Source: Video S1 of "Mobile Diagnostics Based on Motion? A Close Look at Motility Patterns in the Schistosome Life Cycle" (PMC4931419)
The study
The authors look at how different life stages of the parasitic worm Schistosoma mansoni move, using older microscope recordings and computer vision, and ask whether movement could help identify parasites in samples. The life cycle was kept in experimentally infected mice and Biomphalaria snails.

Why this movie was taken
It records the egg stage. A Schistosoma mansoni egg, containing the ciliated larva (miracidium), is exposed to water and filmed live. There is no stain or fluorescent marker; this is transmitted-light microscopy (the methods mention phase contrast), in a single panel. The recording is a digitized VHS tape, original magnification 200×, stated recording rate 15.63 frames per second. One table in the paper appears to use about 30 frames per second, so the true frame interval is unsure. No clock or scale bar is visible in the first and last frames. The other objects in the field are not identified in the paper.

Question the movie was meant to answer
What movements, if any, do the egg and the larva show in water, and do they change over time?

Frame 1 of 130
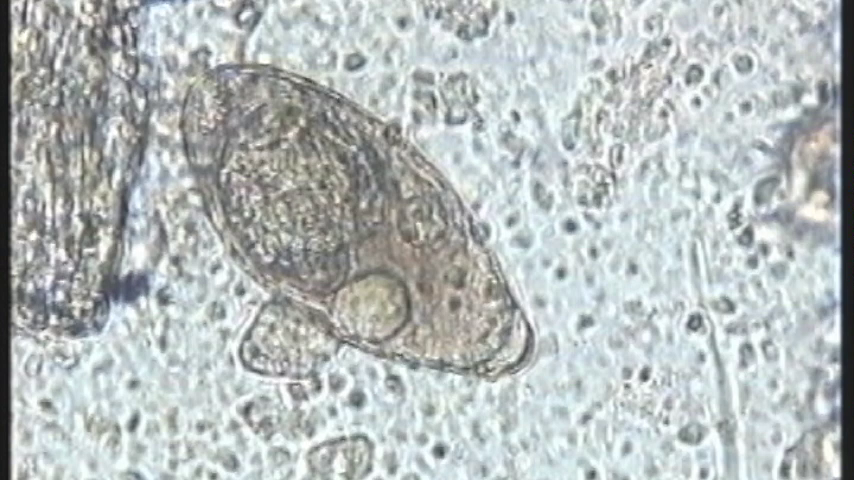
The system is a *Schistosoma mansoni* egg: a tough shell of cross-linked protein enclosing a miracidium, the ciliated larva that must reach a snail. From other work, the unhatched larva stays fairly quiet until the egg meets fresh water. The fall in osmolarity is the main trigger, while the role of light is uncertain [PMC2575399]. Activation brings twitching of the body and rapid beating of the epidermal cilia, and flame cells drive excretory fluid. Water entry and larval activity are thought to help split the shell and release the larva. The movie asks which of these movements occur after water exposure, and whether they change.

At this moment the egg is unhatched, with its shell outline continuous and no larva outside. The larva is probably the dense, granular body in the broader half, its rounded edge facing a smoother compartment toward the narrow end. That compartment is probably the fluid-filled lacuna around the larva. It holds small granules and one large, smooth-edged globule, perhaps one of the vacuoles or lipid-like bodies described in the lacuna of *S. japonicum* eggs [PMC2575399]. The larva therefore does not fill the shell, either because it is contracted or because this is its resting position. The species' lateral spine is not clearly resolved; the lobe beside the shell may be debris. Individual cilia are not resolved, and one frame cannot show whether the larva is moving or viable.

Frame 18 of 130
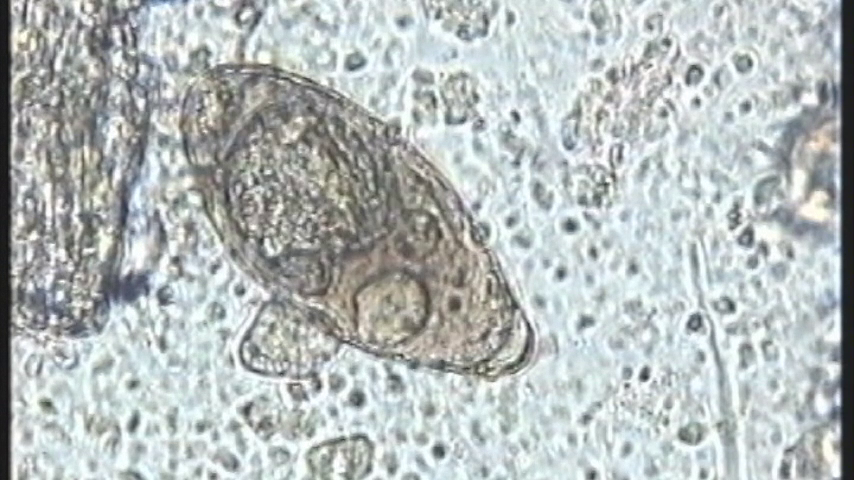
The larva is alive and deforming its body inside the intact shell, which settles the viability question left open at the start. The shell and surrounding objects hold their places while the granular body changes contour: a rounded lobe bordering the fluid compartment becomes distinct, and the neighbouring edge bulges toward the narrow end. Body-wall muscles are the likely drivers, squeezing tissue from one region to another. Beating cilia could stir the fluid but would not easily reshape the body.

The large globule drifts slightly toward the narrow end and stays round, so it is probably loose in the compartment and carried by displaced fluid; a smaller vesicle also shifts a little. A slight focus change may account for part of the sharper larval outline, but not for structures moving in different directions. The picture renews only about every fifth frame here, so the change spans just four distinct images. If this is a slow-motion replay, the real movement was several times faster than the 0.6–1.1 s of playback. Cilia remain unresolved, and nothing suggests hatching yet.

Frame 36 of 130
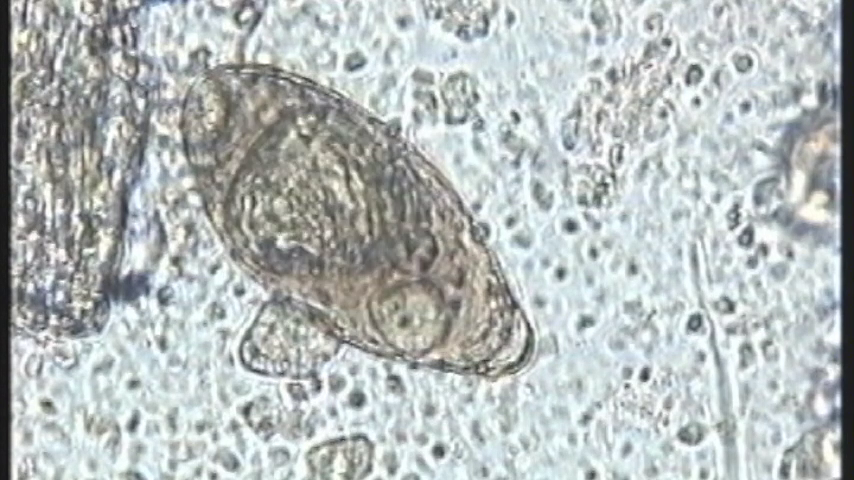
The larva keeps reshaping itself and now pushes a broader front into the fluid compartment. The rounded lobe at its edge is still distinct at the start of this interval and merges into the body about midway, leaving a smoother, dark margin. The large globule moves further toward the narrow end without losing its round outline, and a smaller vesicle beside the larva shifts the same way. This fits displacement by the advancing body, as body-wall muscles redistribute tissue inside a shell that does not visibly change shape.

Closely spaced, roughly parallel ridges become clearer across the larva's flank. They are probably folds in the body wall as it shortens or bends, though rows of cilia are possible and focus affects their sharpness. At the broad end, a rounded vesicle-like structure and the larva's curved boundary also stand out more, suggesting that its body may have shifted as well as deformed.

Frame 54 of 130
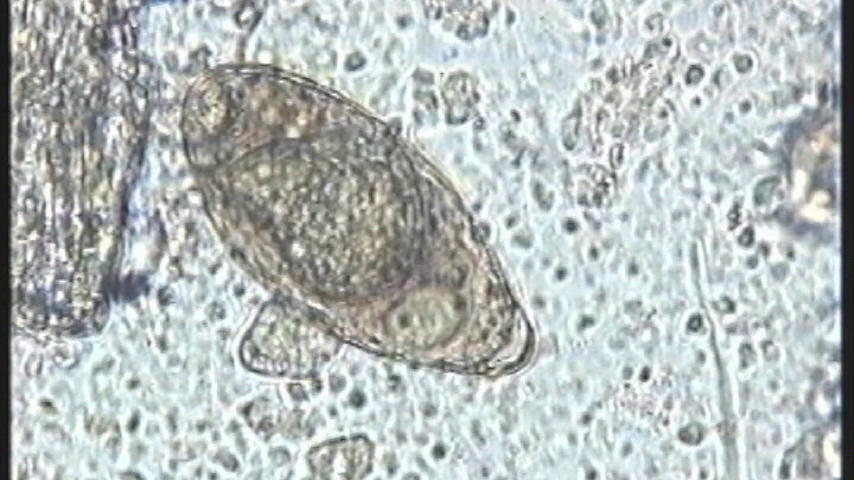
The larva now changes posture as well as shape, withdrawing from part of the egg's broad end and spreading toward one side wall. Its rear boundary swings and flattens, opening a larger, granule-filled space behind it, while a small lobe shows briefly at the opposite edge and is absorbed into a rounder front. The apparent pauses and jumps are steps in the replay: each new image differs from the one before by about the same amount, so the larva gives no sign of resting between movements. Muscle squeezing a nearly constant-volume body, perhaps with some rolling, would explain this better than ciliary stirring.

The parallel ridges deepen across the flank, then give way to granular texture within a few images. That favours temporary body-wall folds over fixed ciliary rows, though rolling or a change of focal plane could also hide them. The large globule edges toward the narrow end, blurs, then drifts slightly back and looks more oval, so its displacement is not simply one-way and the moving body may be pressing on it or lifting it out of focus. The shell remains closed and keeps its shape, with no sign of hatching.

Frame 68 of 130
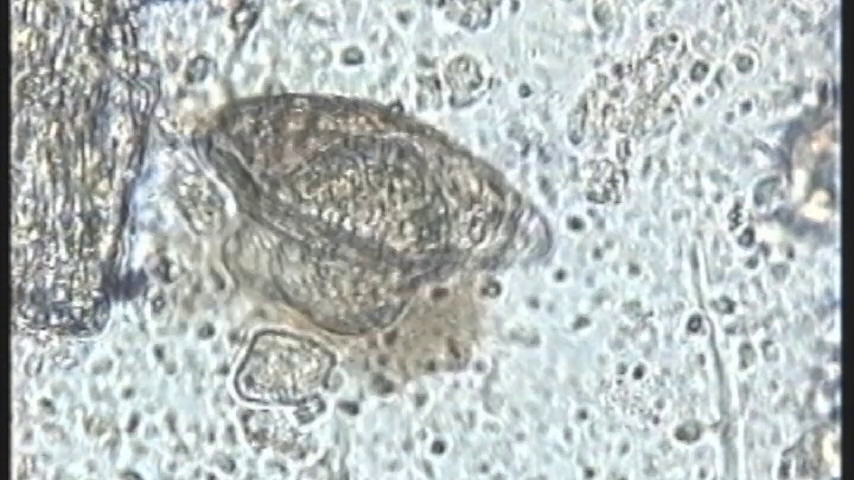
The egg is hatching: its shell, still closed just after the last note, splits along one side between two successive distinct images. The first image of the burst overlays the intact outline on a displaced shell, so rupture took no more than one image interval, roughly 0.04 s if this is a slow-motion replay and up to about 0.2–0.3 s if it is not. A long slit then separates the shell wall from a smooth-edged bulge. The bulge is at first pale and finely striated, then more granular and rounded as it pushes outward, while a dense, ridged body stays within the shell's outline. The bulge may be part of the larva squeezing out or an envelope stretched over it. In *S. japonicum* an outer envelope comes out as a sac around the larva, but this is described as a difference from *S. mansoni* [PMC2575399].

Fluid and granules spill out near the narrow end as a tinted cloud, and the large globule is no longer recognisable, so it has probably burst or dispersed. The shell recoils, its narrow tip swinging by roughly a fifth of the egg's length. So abrupt a release suggests stored pressure, probably from osmotic water entry, with larval contractions perhaps tipping a weakened shell past failure. Neither cause can be measured here. The lobe beside the shell is pushed away as a separate piece, confirming that it was not the spine.

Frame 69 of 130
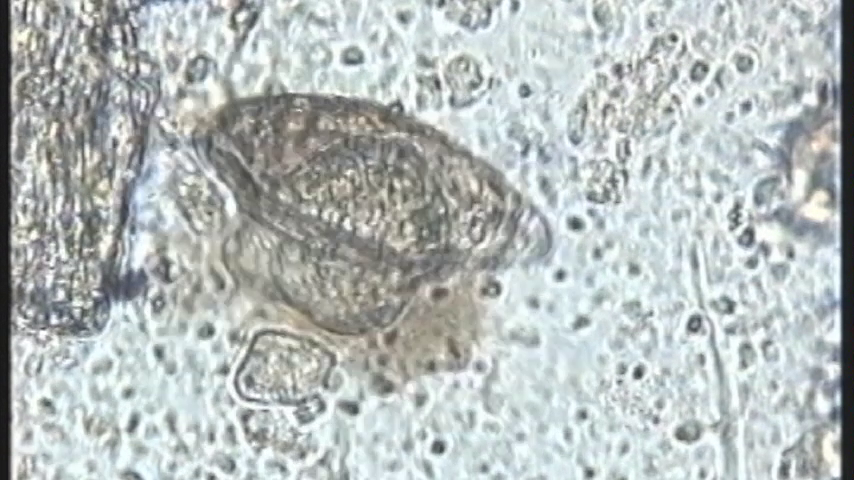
The hatching egg shows no change here because this is the same picture held for a second frame, so it says nothing about whether the larva has paused. The state is the one just described: a smooth-edged bulge lies against the split shell, granular tissue with fine ridges still lies within the shell's outline, and the spilled cloud sits near the narrow end.

The larva therefore probably still has much of its body inside, with or without part of it in the bulge. Whether the first burst has spent the stored pressure, leaving further escape to the larva's own muscles and cilia, cannot be judged from this frame. Neither ciliary beating nor a new body contraction can be recognised.

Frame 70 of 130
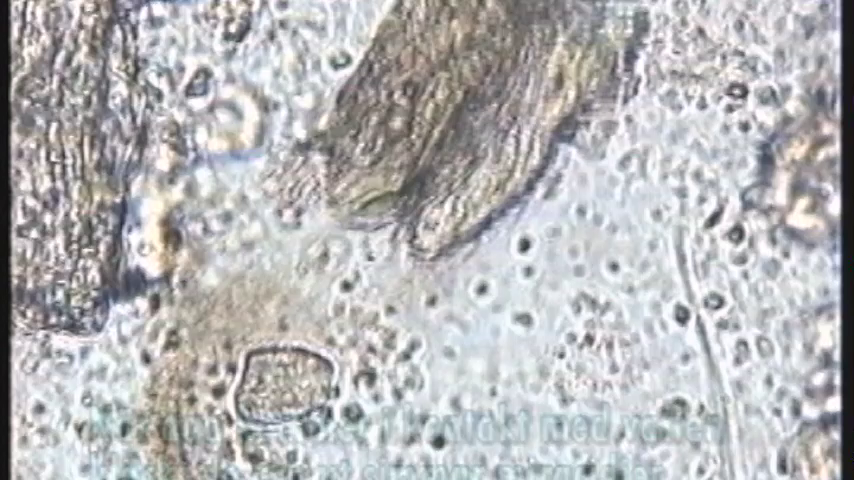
The hatching egg is now seen at a later stage, turned and moved away from its spilled contents, with the opening apparently much wider. The recording has been cut: a caption absent from the previous frame is already on screen and fading, and the image tone also shifts. An unknown time is therefore missing, and the egg's turning and displacement were not filmed here. The same neighbouring debris shows that this is the same egg and place.

Two elongated, granular bodies lie side by side, separated by a dark seam. One is probably the split shell, with a curved lip at its end. The other, with lengthwise ridges and a rounded tip that reaches further, may be the larva stretching out, but two gaping shell halves with larval tissue between them would look similar. The tinted cloud is broader, fainter and spread around the detached lobe, so its contents have dispersed during the gap. Larval contractions, ciliary beating or further release of pressure could all have moved the egg, but no speed or sequence can be inferred.

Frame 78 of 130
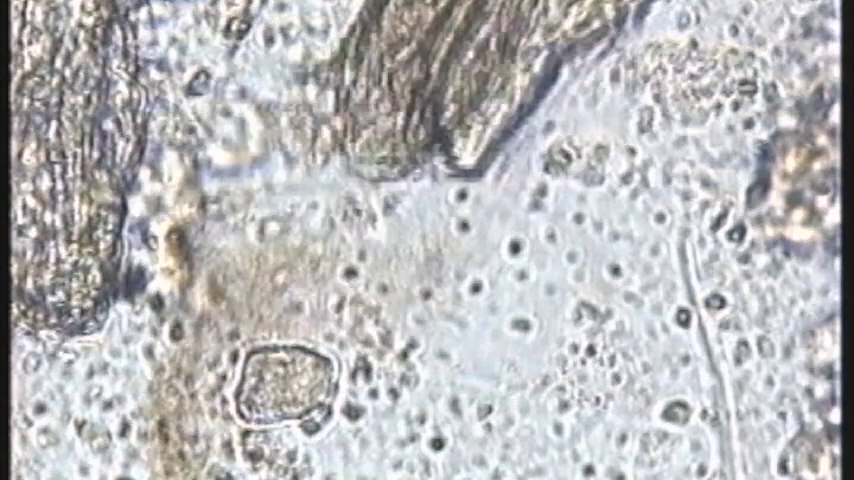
The ridged body is drawing back past its neighbour. Its tip retreats by about a fifth of the egg's original length, a little faster at first than later, while the end of the other body draws back less than half as far. What began as the longer of the two ends is now about level with its neighbour, and the seam between them swings to a steeper angle. Small round particles appear beneath the retreating tip and stay nearly in place, as does the detached lobe, so this is not the field moving. At normal tape speed the interval lasts about 0.3 s. A larva sliding within or beside the split shell, contracting or beating its cilia, would explain unequal movement and would tug the shell along; residual outflow or shell recoil is also possible.

The ridged body's rounded tip becomes narrower and more sharply edged. That could be muscular narrowing of the larva, but a shell flap turning edge-on would look similar. The two bodies have not clearly separated, so complete escape is not shown. Cilia remain unresolved, and the residue near the lobe persists.

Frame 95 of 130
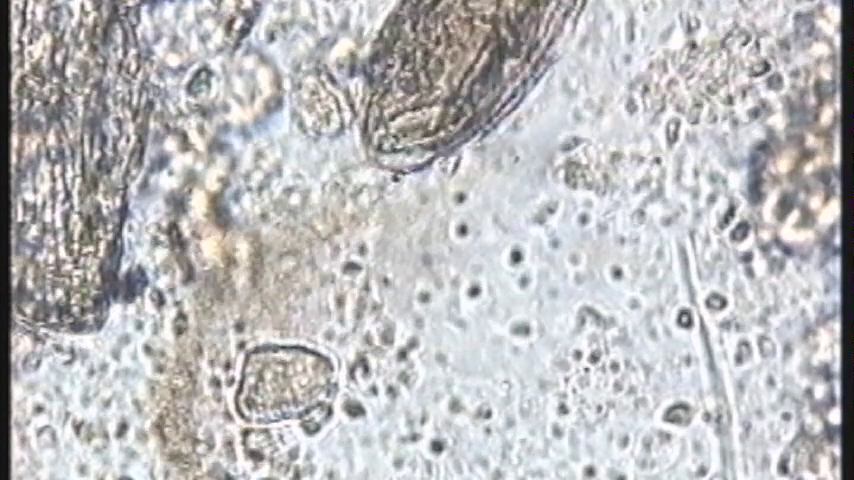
The larva has probably escaped, because the two bodies now part. The sharply tipped, ridged one, which I had tentatively called the larva, swings toward level as it slides away along its neighbour and leaves view within about 9 frames, roughly 0.3 s at normal tape speed. Once clear, its trailing end covers about three to four egg lengths per second. The other body stays almost in place, and nearby particles hardly move, so bulk flow is unlikely to have carried off just one. Self-propulsion fits best: freshly hatched *S. mansoni* larvae swim at about 2.2–2.4 mm/s, driven by cilia [PMC3040701], many body lengths per second and more than enough for this, although no cilia are resolved here. A loose debris patch beside its path looks briefly stretched, perhaps by its wake.

The body left behind has a smooth, double-contoured rounded end with a clear rim, much like the narrow end of the shell before rupture. This suggests the shell wall, probably holding folded membranes and residual material. After the departure it shows only slight internal shifts, unlike the strong reshaping before hatching. Its dense contents leave some doubt: a torn shell flap leaving with the larva still inside is less likely, but not excluded.

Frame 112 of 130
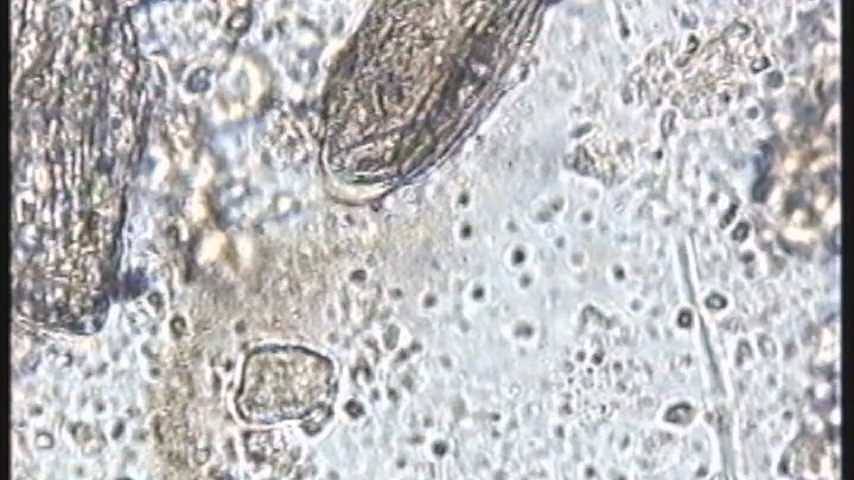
The body left behind is not inert: it creeps back toward the spilled material, rounded end first, by about a third of its own width in 0.6-1.1 s. Nearby free particles barely move, so bulk flow is unlikely. A granule stuck to its tip rides along, and loose debris beside it is pushed aside. Free miracidia swim far faster, so this does not look like free swimming.

A clear crescent widens inside the rounded end as the thin outer wall advances further than the dense contents, while the dark folds along its flank also shift. This supports a flexible envelope, probably the shell, sliding over loosely held material. Residual membranes could be settling as the shell recoils, or something beyond the field, perhaps the departed larva, could be pushing it. But a larva still contracting inside would also fit, so this weakens my earlier contrast with pre-hatching activity and leaves the escape probable, not proven. No cilia are resolved.

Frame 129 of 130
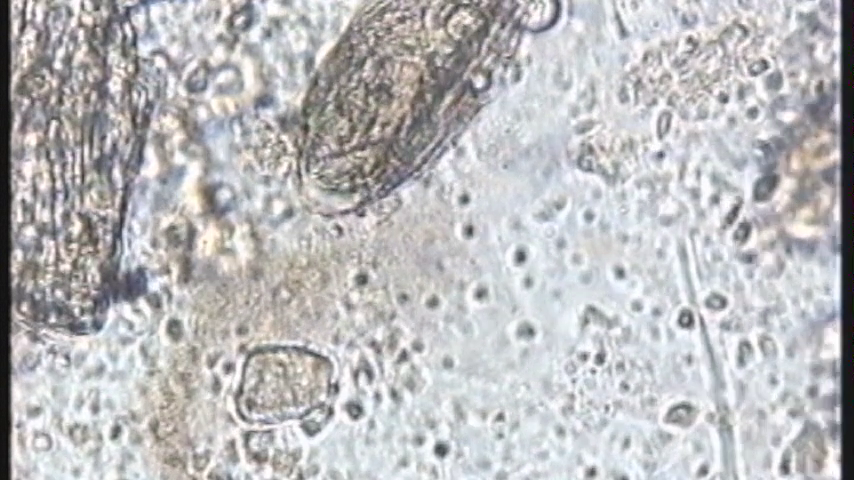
The body left after hatching is still creeping, now more slowly: it moves roughly an eighth of its width, rounded end first and increasingly sideways, and it loses speed smoothly through the interval. Free particles stay in place, while the loose debris clump beside it is pushed along. A gradual slowing without the earlier bulging fits a flexible shell relaxing or coasting to rest better than renewed contractions, though a weakly contracting larva inside could do much the same.

The clear crescent beneath the tip wall persists at about the same width, so wall and contents are no longer separating. The lengthwise folds give way to coarser texture, so the contents may still be shifting or rolling inside, but the whole picture softens in the last few frames, which accounts for part of this. A round, clear vesicle comes into view on the far flank, probably a fluid-filled bleb or droplet carried by the body.

No free larva reappears, so escape remains probable. The sequence does show strong reshaping in the closed egg, abrupt rupture, one fast departure and then slow residual motion, with cilia never resolved.

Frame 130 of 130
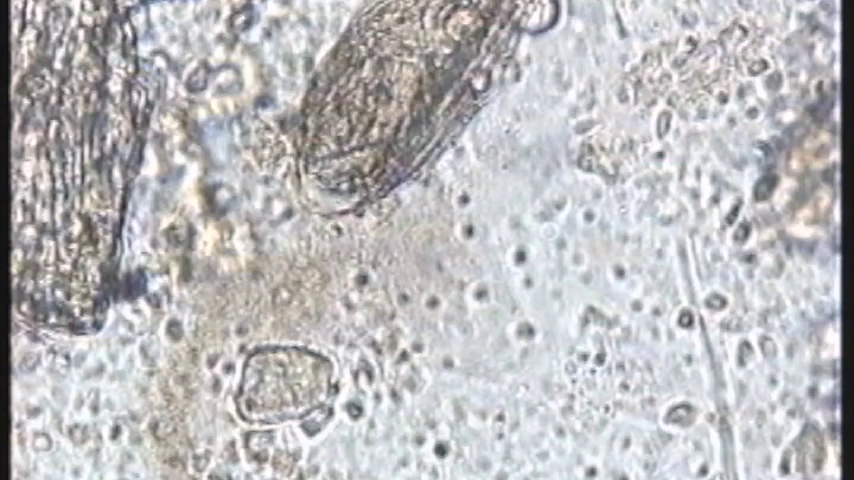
The body left after hatching shows no clear change over this last step of roughly 0.03–0.06 s. Its rounded end, the granule stuck near its tip and the vesicle on its far flank move by no more than the slow creep already under way would predict. The clear crescent is also unchanged, so the wall and the contents have not separated further. The step is too short to show whether the movement has ended.

The interior texture looks a little different, but the surroundings have softened in the same way over the last few frames, so this is no evidence that membranes or larval tissue shifted beneath the wall. Cilia remain unresolved, no larva reappears, and escape stays probable rather than proven.

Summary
A *Schistosoma mansoni* egg holds a ciliated larva in a tough shell. From other work, dilution in fresh water activates the larva, and water entry helps break the shell [PMC2575399]. The movie joins two clips. Before frame 70 the picture renews only about every fifth frame, probably a slow-motion replay, so real times there may be about four times shorter than playback. After the cut, repeats at every sixth frame suggest 25 distinct images per second in a 30-per-second file.

Through frame 57 (about 1.9 s of playback, perhaps 0.5 s in reality) the shell stayed closed while the larva reshaped its body, probably by body-wall muscle. Folds came and went, the globule shifted toward the narrow end, and by frame 54 the larva had withdrawn from part of the broad end. The shell split along one side between frames 57 and 58, within one image interval, spilling its contents. A cut before frame 70 hides an unknown time; afterward two elongated bodies lay side by side. One drew back past the other (70–78) and left view by about frame 87, probably the free larva. The other, probably the shell with residual material, crept ever more slowly until the end.

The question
The movie answers this partly. It clearly shows that the larva moves inside the egg: its body deforms from image to image within a fixed shell (frames 1–57). Activity then changes abruptly, with side rupture and outflow (57–68), and, after the cut, sliding of the two bodies (70–78), rapid departure of one (78–87) and slowing creep of the other (95–130). Before rupture the egg itself showed no movement.

The movie does not resolve cilia, so it cannot show ciliary beating directly. Escape is probable, not proven, because the departing body was never seen whole and the cut hides the start of its emergence. One egg, with no dry or isotonic control, cannot show that water caused the change.

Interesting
1. The shell failed suddenly along one side, and the egg recoiled. The rupture is well supported; stored osmotic pressure is a moderately confident guess. High-speed filming of eggs with active or paralysed larvae, across graded osmolarities, would separate pressure from muscular force.

2. Before rupture, the larva shifted away from the broad end and displaced the globule toward the narrow end. The shift is fairly certain, although rolling contributes doubt. It might load one part of the shell or merely be restless activity. In *S. japonicum*, most larvae swing across the egg just before rupture, apparently bracing against the shell [PMC2575399]. Tracking larval posture in many eggs, including ones that fail to hatch, would show whether it predicts the time and site of rupture.

3. The remaining body crept toward the spilled material, slowing smoothly, while a clear crescent widened beneath its wall and then held steady. The motion is clear; its cause is not. Shell recoil, pushing from outside the field or a larva still inside could explain it. Wider-field filming with a larval nuclear stain and a ciliary label would identify both bodies.

